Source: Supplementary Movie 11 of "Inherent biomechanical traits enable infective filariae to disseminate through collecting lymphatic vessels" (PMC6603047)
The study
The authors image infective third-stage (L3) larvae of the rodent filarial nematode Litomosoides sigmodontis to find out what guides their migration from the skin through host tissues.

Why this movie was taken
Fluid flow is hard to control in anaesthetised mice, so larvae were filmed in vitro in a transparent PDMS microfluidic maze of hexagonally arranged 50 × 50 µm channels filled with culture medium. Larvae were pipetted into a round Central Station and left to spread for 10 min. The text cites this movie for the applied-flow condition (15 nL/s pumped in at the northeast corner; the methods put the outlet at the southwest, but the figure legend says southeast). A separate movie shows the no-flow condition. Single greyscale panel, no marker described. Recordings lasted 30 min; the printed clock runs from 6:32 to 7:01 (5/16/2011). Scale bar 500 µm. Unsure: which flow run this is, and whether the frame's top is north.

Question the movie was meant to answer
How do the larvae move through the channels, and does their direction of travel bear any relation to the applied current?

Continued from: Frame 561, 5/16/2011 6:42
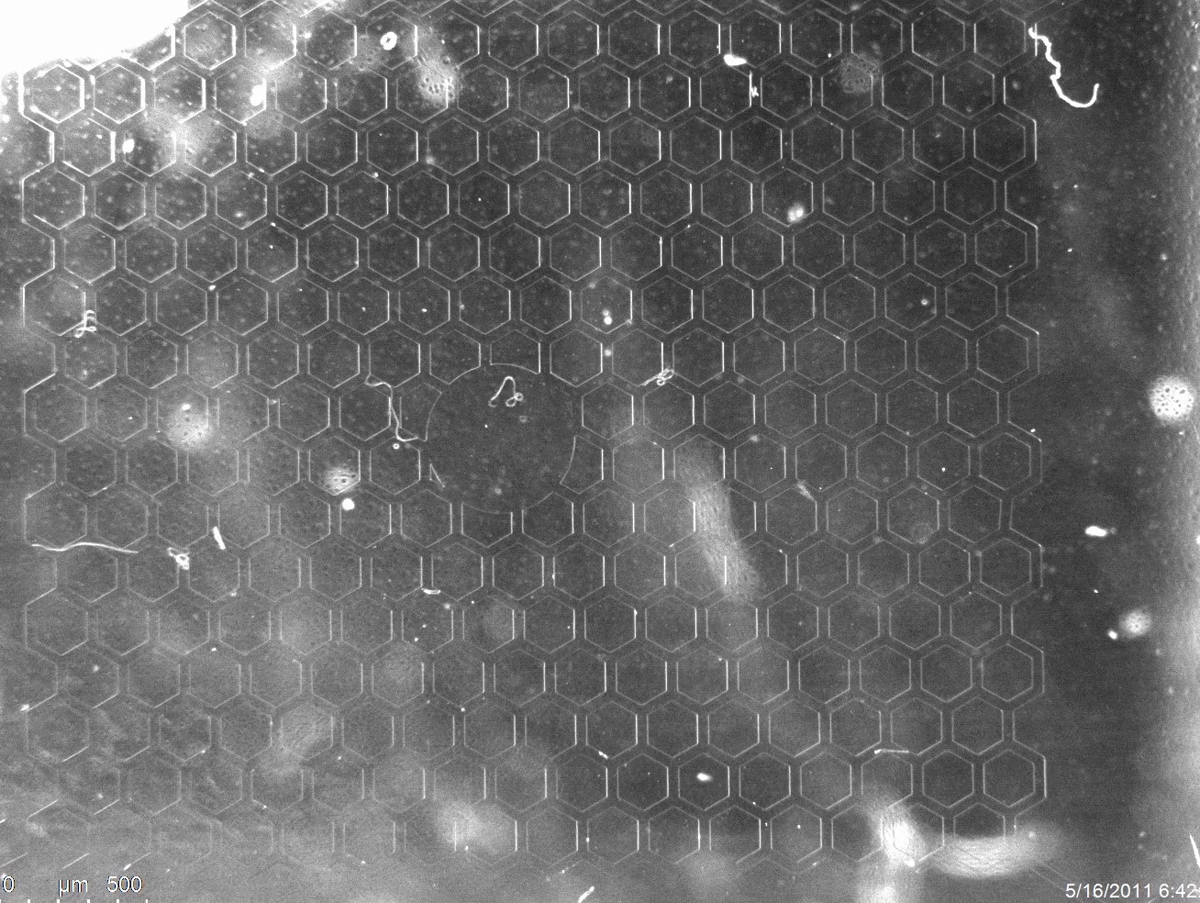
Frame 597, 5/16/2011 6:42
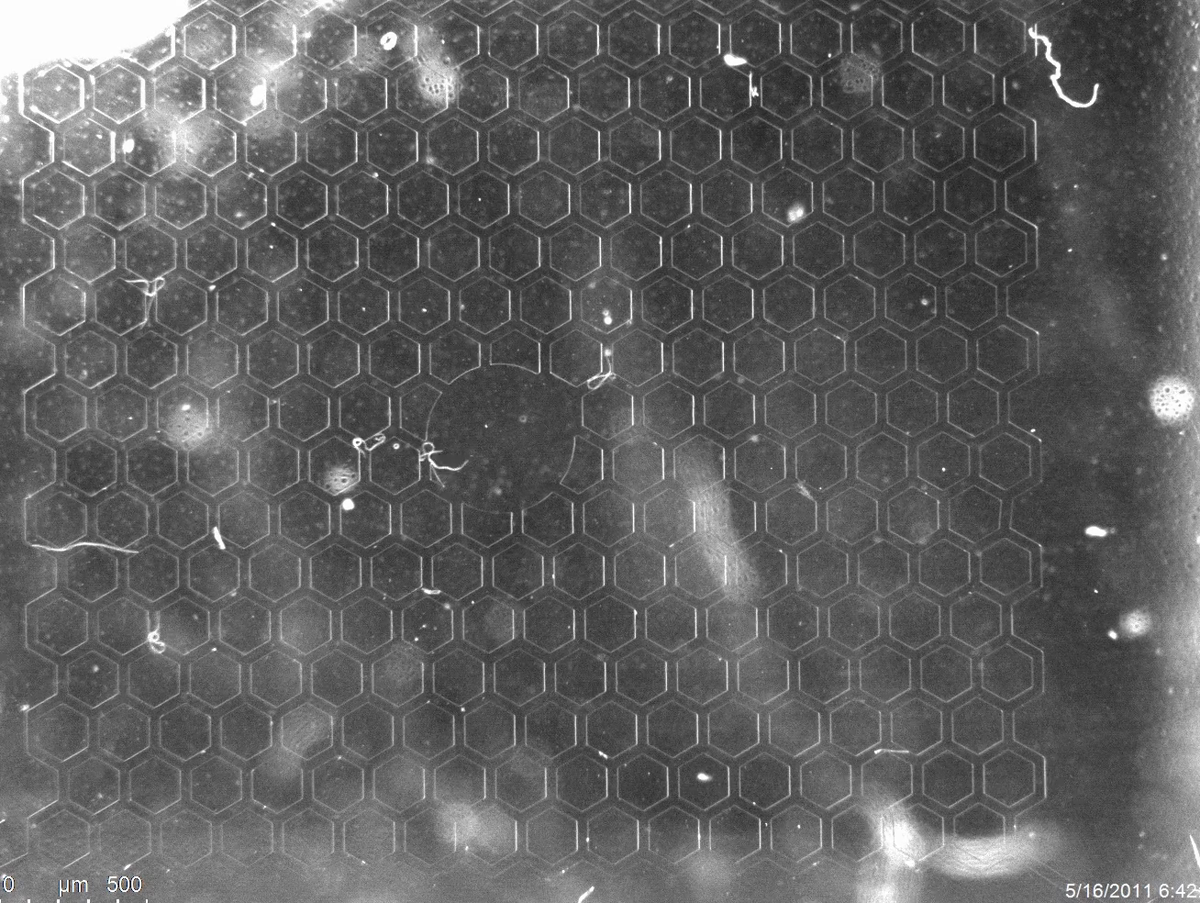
The larvae are still driving themselves by folding and extending, and their headings diverge within a single clock minute. The western larva unfolds along its channel and ends about one post-width to the right and slightly higher, while the larva near the rod stretches back to it, recoils and descends roughly a row and a half. The larva right of Central Station coils and stretches left toward its rim.

The larva inside the station uncoils from a loop into an S and reaches the western exit, so it can make headway with few side walls to push on; it probably uses the floor or ceiling, though current could help. There it tangles with the stretched larva. They then separate, one ending farther left and the other at the rim, but their identities are lost in the overlap. Brief contact at a shared exit needs no attraction.

The nearly straight larva barely moves, consistent with sticking or inactivity. The opposing moves fit active search, with at most a weak leftward bias.

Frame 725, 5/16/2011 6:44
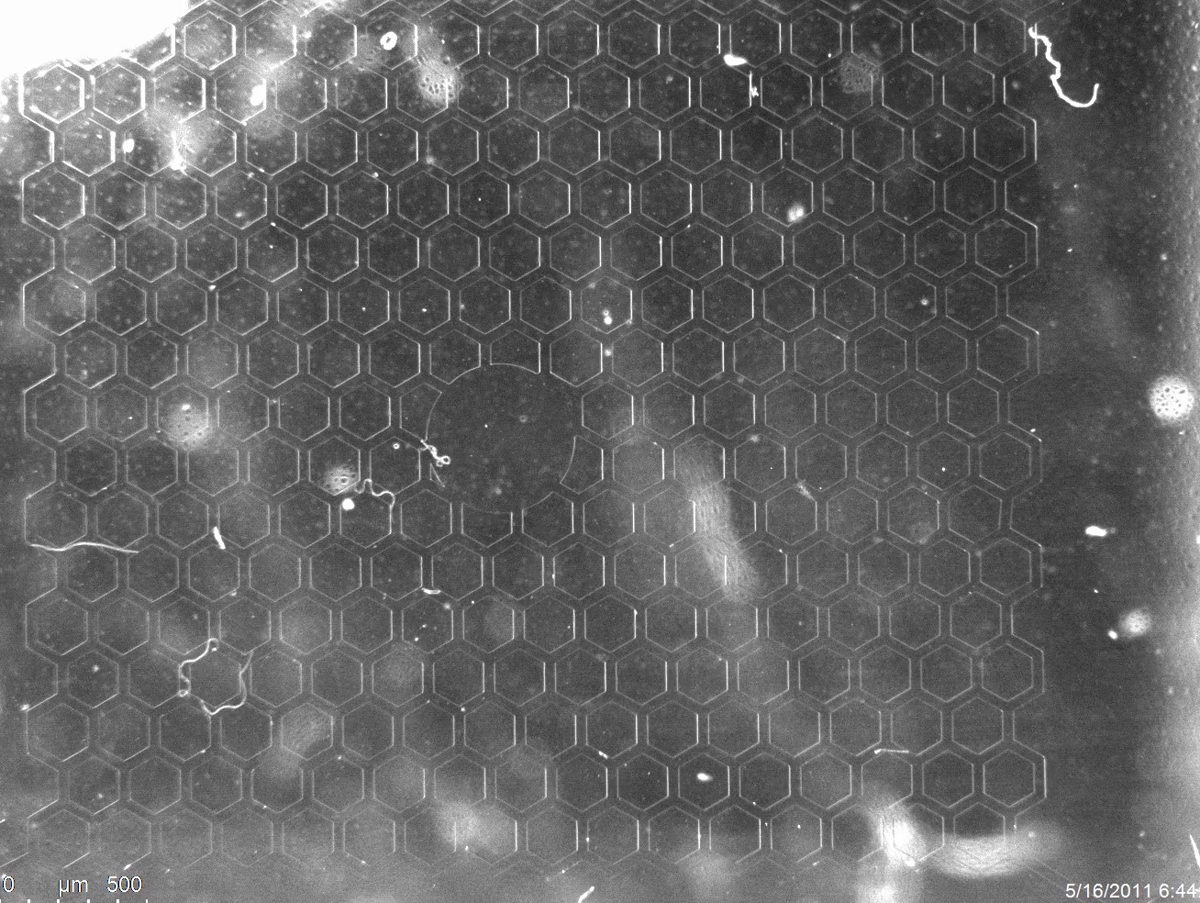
The larvae are moving actively and again split in opposite directions, so no single heading describes them. The western larva climbs more than two rows and then fades into the upper-left glare, while at least one larva west of Central Station works down and left past the bubble. The larva on the station's upper-right rim enters the open chamber and, still balled up, shifts about 0.3 mm left and down in 3 s. It slows, and within about 15 s joins the larva at the western exit. A compact ball has little wall to push on and this is several times the usual pace in the channels, so current probably carried it.

At that exit and around the bubble, larvae overlap, stretch out and part, so individual identities are uncertain; one ends coiled at the rim and another bent beside the bubble. The lower-left larva climbs slightly, then moves right and down. It and the descending larva appear to end wrapped around the same post. Shared channels can explain this meeting without attraction.

The nearly straight larva hardly moves, its leading end still at the maze's left margin. Fast leftward transit across the chamber alongside a sustained climb within the channels fits self-propelled search in a current that displaces larvae most when they are unbraced.

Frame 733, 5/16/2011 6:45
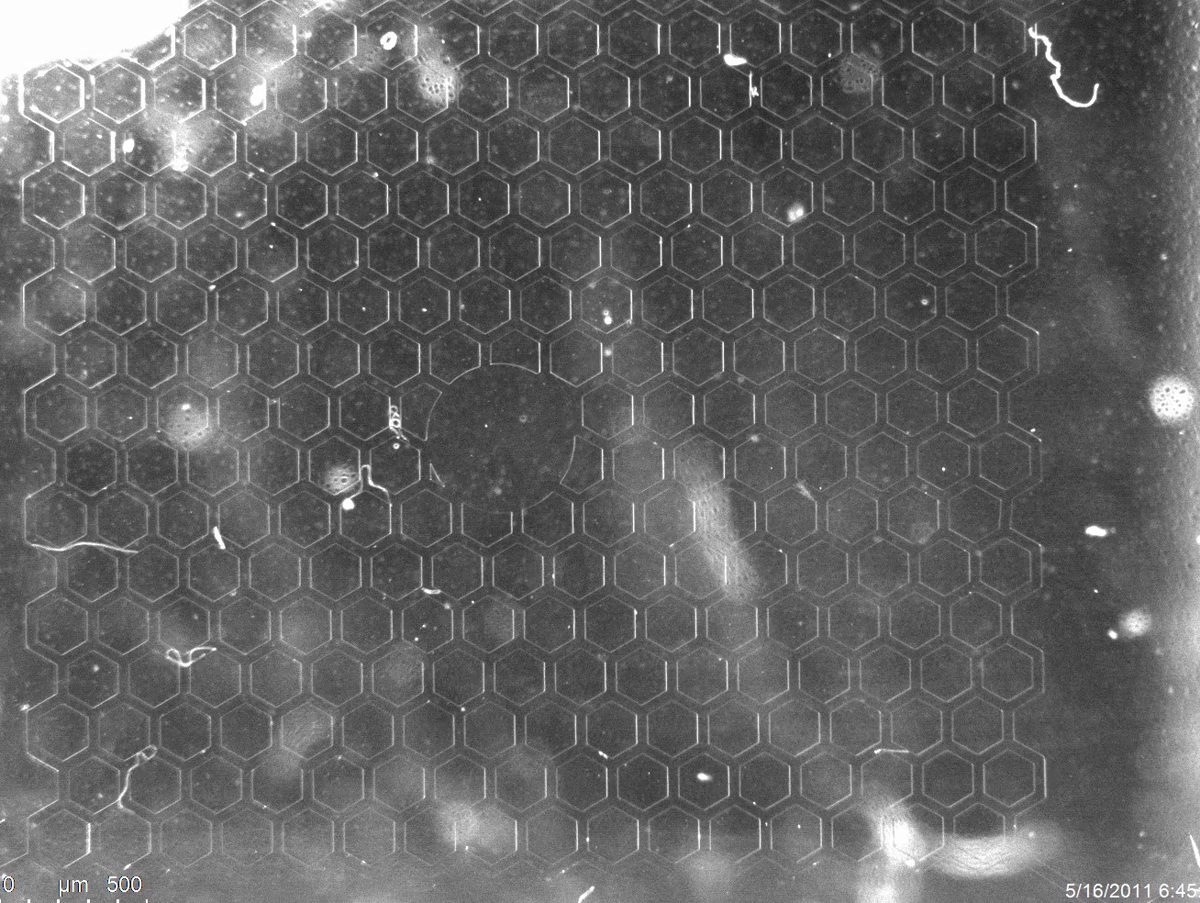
The larvae are moving by concertina-like folding, in which one body fills a channel with stacked bends and probably braces them against both walls before straightening. At Central Station's western rim, the looped larva stretches left, coils again, then packs itself into the adjoining channel, slightly up and left. The larva beside the bubble folds and unfolds almost in place, so vigorous bending need not give net travel.

The two that shared a post in the lower left part. One stacks its bends in a side channel and ends loosely folded at the junction just above, while the other, stretched, lies about one and a half rows lower and one post farther left. A brief glare hides part of that descent, so which larva made it is probable rather than certain. Their separation again argues against lasting attraction.

The nearly straight larva stays fixed. The two clear displacements both go left, but one rises and one falls, leaving at most a weak leftward bias.

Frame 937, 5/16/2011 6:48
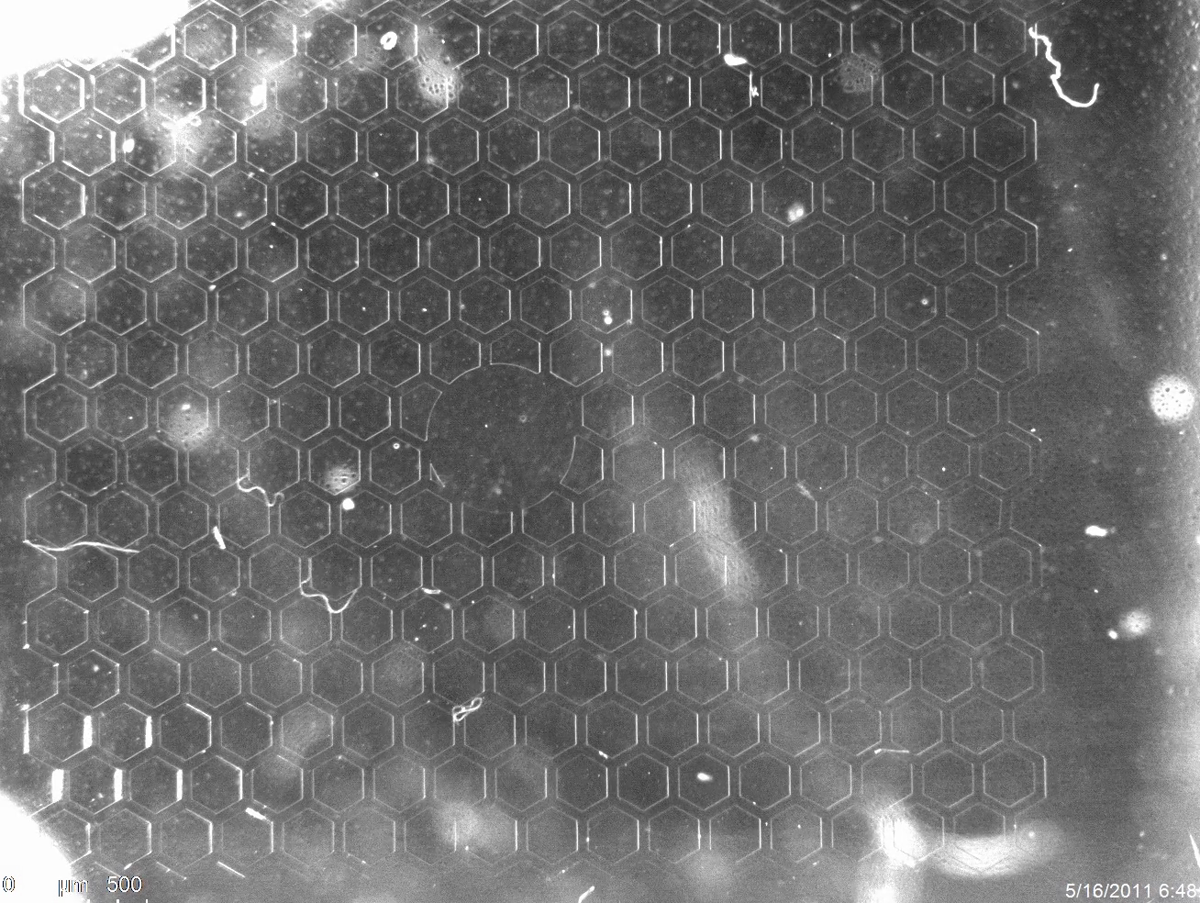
The larvae are still exploring by coiling and stretching, and one now makes long headway to the right, against the leftward lean I had described. The larva loosely folded in the lower left unfolds, crosses over two rows of channels and ends about four to five post-widths right and one row lower, roughly 1 mm in three minutes. It alternates compact folds with near-full extension, so this is crawling rather than carriage.

The two larvae west of Central Station pass the bubble and zigzag left, but late moves near the rod make their identities uncertain. One ends left of the bubble, the other lower and near its column. Their reversals at junctions look like repeated route choices.

The lowest larva vanishes early and probably left the view. A folding shape in the upper-left glare is probably the earlier climber. The nearly straight larva stays put.

If the current is steady and runs leftward, this long opposite run shows that a larva braced in the channels can make headway against it. The corner brightness builds slowly again, as it has before clearing every two to four minutes since the start, so it gives no sign that the flow has changed.

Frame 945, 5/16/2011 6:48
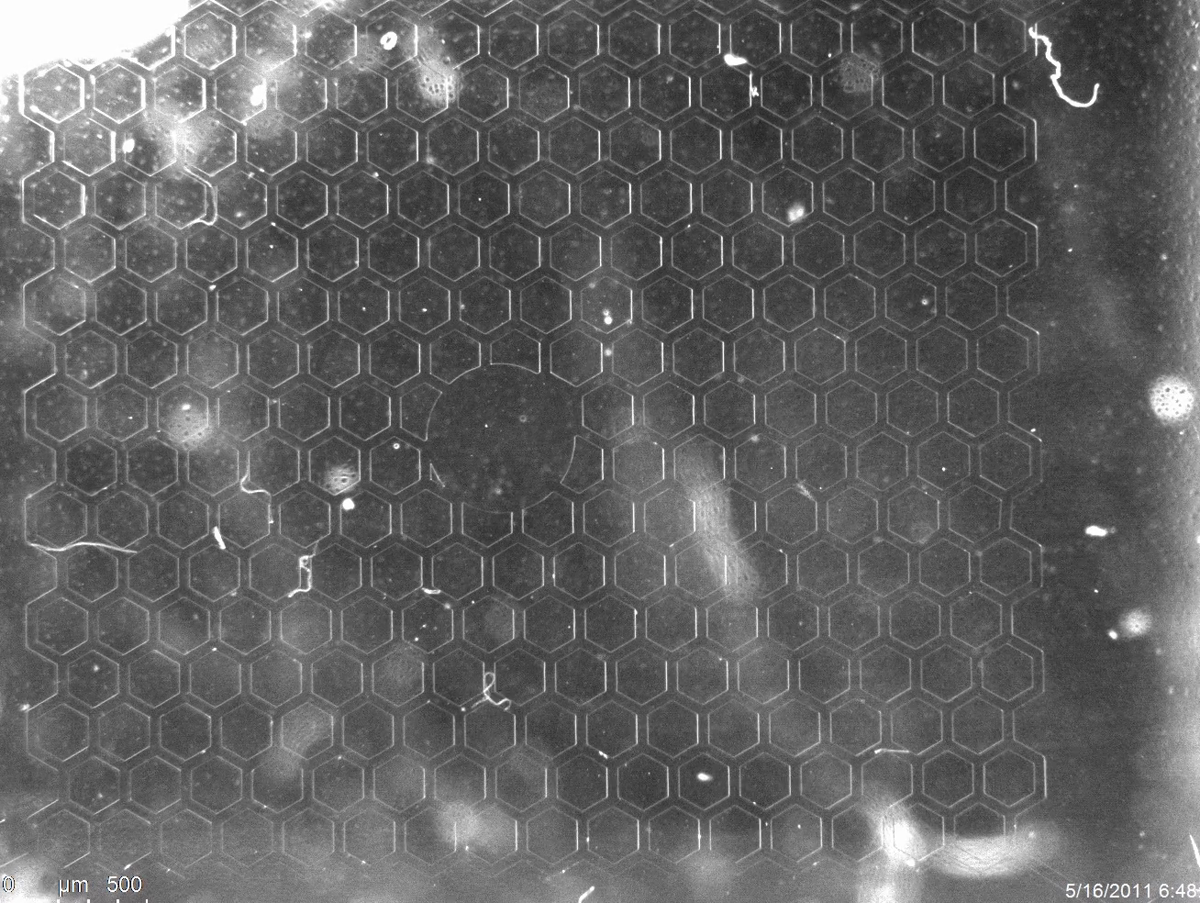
The larvae cycle between folding and stretching, but within one clock minute most of this bending yields little travel. The larva left of the bubble bunches up, loops, then stretches around a post almost where it began. The one below it coils, extends along a vertical channel, then stacks its bends there, ending less than half a post-width away. The larva lower in the maze packs into a channel and loosens, shifting less than half a row upward and less than half a post-width right. Such shuffling fits bracing and probing at junctions before a choice of route.

The clear displacement is by the larva in the upper-left glare: it unfolds into view and follows one post's wall downward and right by over a row, supporting my view that it was the earlier climber and showing a reversal.

The nearly straight larva stays put. With these small, opposed moves, no shared heading appears. The stray brightness clears abruptly across the field and leaves the channels unchanged, so it need not reflect any change in flow.

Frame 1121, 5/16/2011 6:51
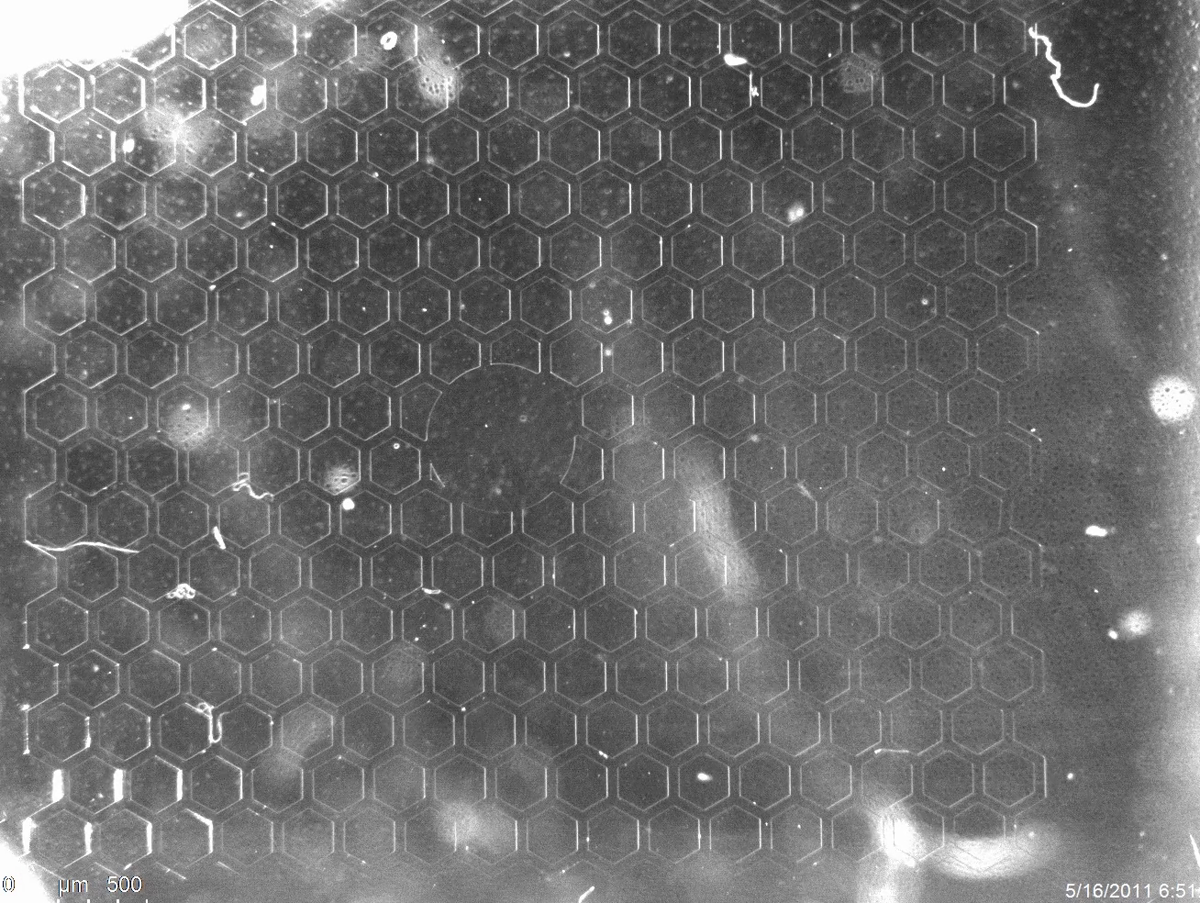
The larvae alternate search with long crawls, and a leftward lean returns, strongest in the second half of the interval. The lower larva first climbs over a row and drops back, then unfolds and coils its way left, ending four to five post-widths (about 1 mm) from where it began. That undoes most of its earlier rightward run, so one animal can travel both ways along the same axis.

The two larvae west of Central Station overlap early, so their identities are uncertain. One reaches the station's western rim, loops there, then passes above the bubble and back to the left. The other stretches beside the rod and works down and left. The upper-left larva moves left and down, reverses upward and is lost in the glare.

Three leftward runs at similar times could reflect a shared bias, perhaps current, or coincidence. Their folds and detours show active crawling, and the nearly straight larva stays put. The stray brightness is building again as in earlier cycles, with no visible change in the channels.

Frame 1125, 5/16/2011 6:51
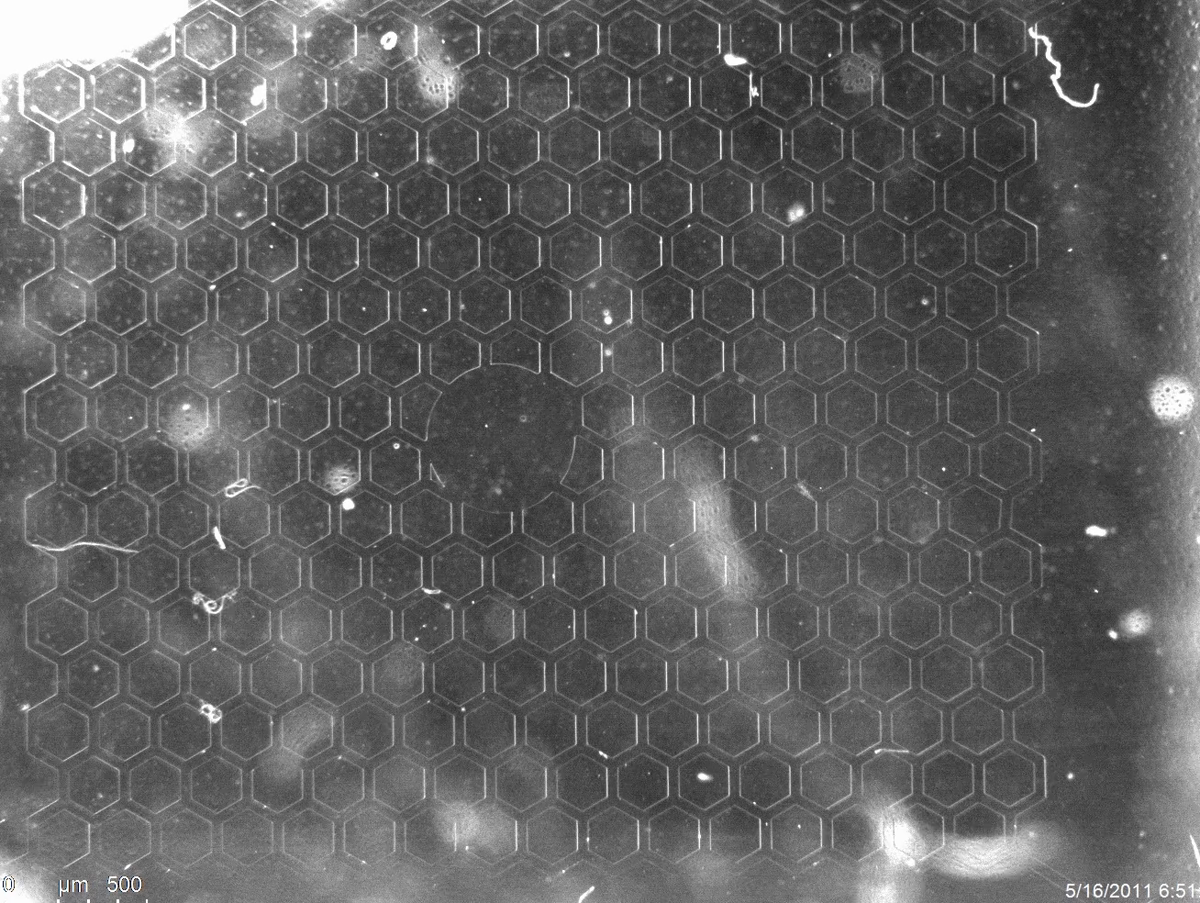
The larvae are reshaping in place more than travelling. Each active animal folds or unfolds, but none gains more than about half a post-width. The larva above the rod pulls its trailing, wavy end into a narrow closed loop. The lowest one shortens from a partly stretched shape along its channel into a small ball at almost the same spot. The larva between them does the opposite, opening from a compact coil into a looser, wider form around a junction, less than half a post-width to the right.

With neighbours in opposite phases, the bending is probably paced by each worm's own body-wall muscle and nervous system, not imposed by a shared pulse of flow. The nearly straight larva stays put, and the earlier leftward lean is not sustained over these few seconds.

The whole field briefly brightens, then the stray light clears with the maze intact, as in earlier cycles, so it says nothing about flow.

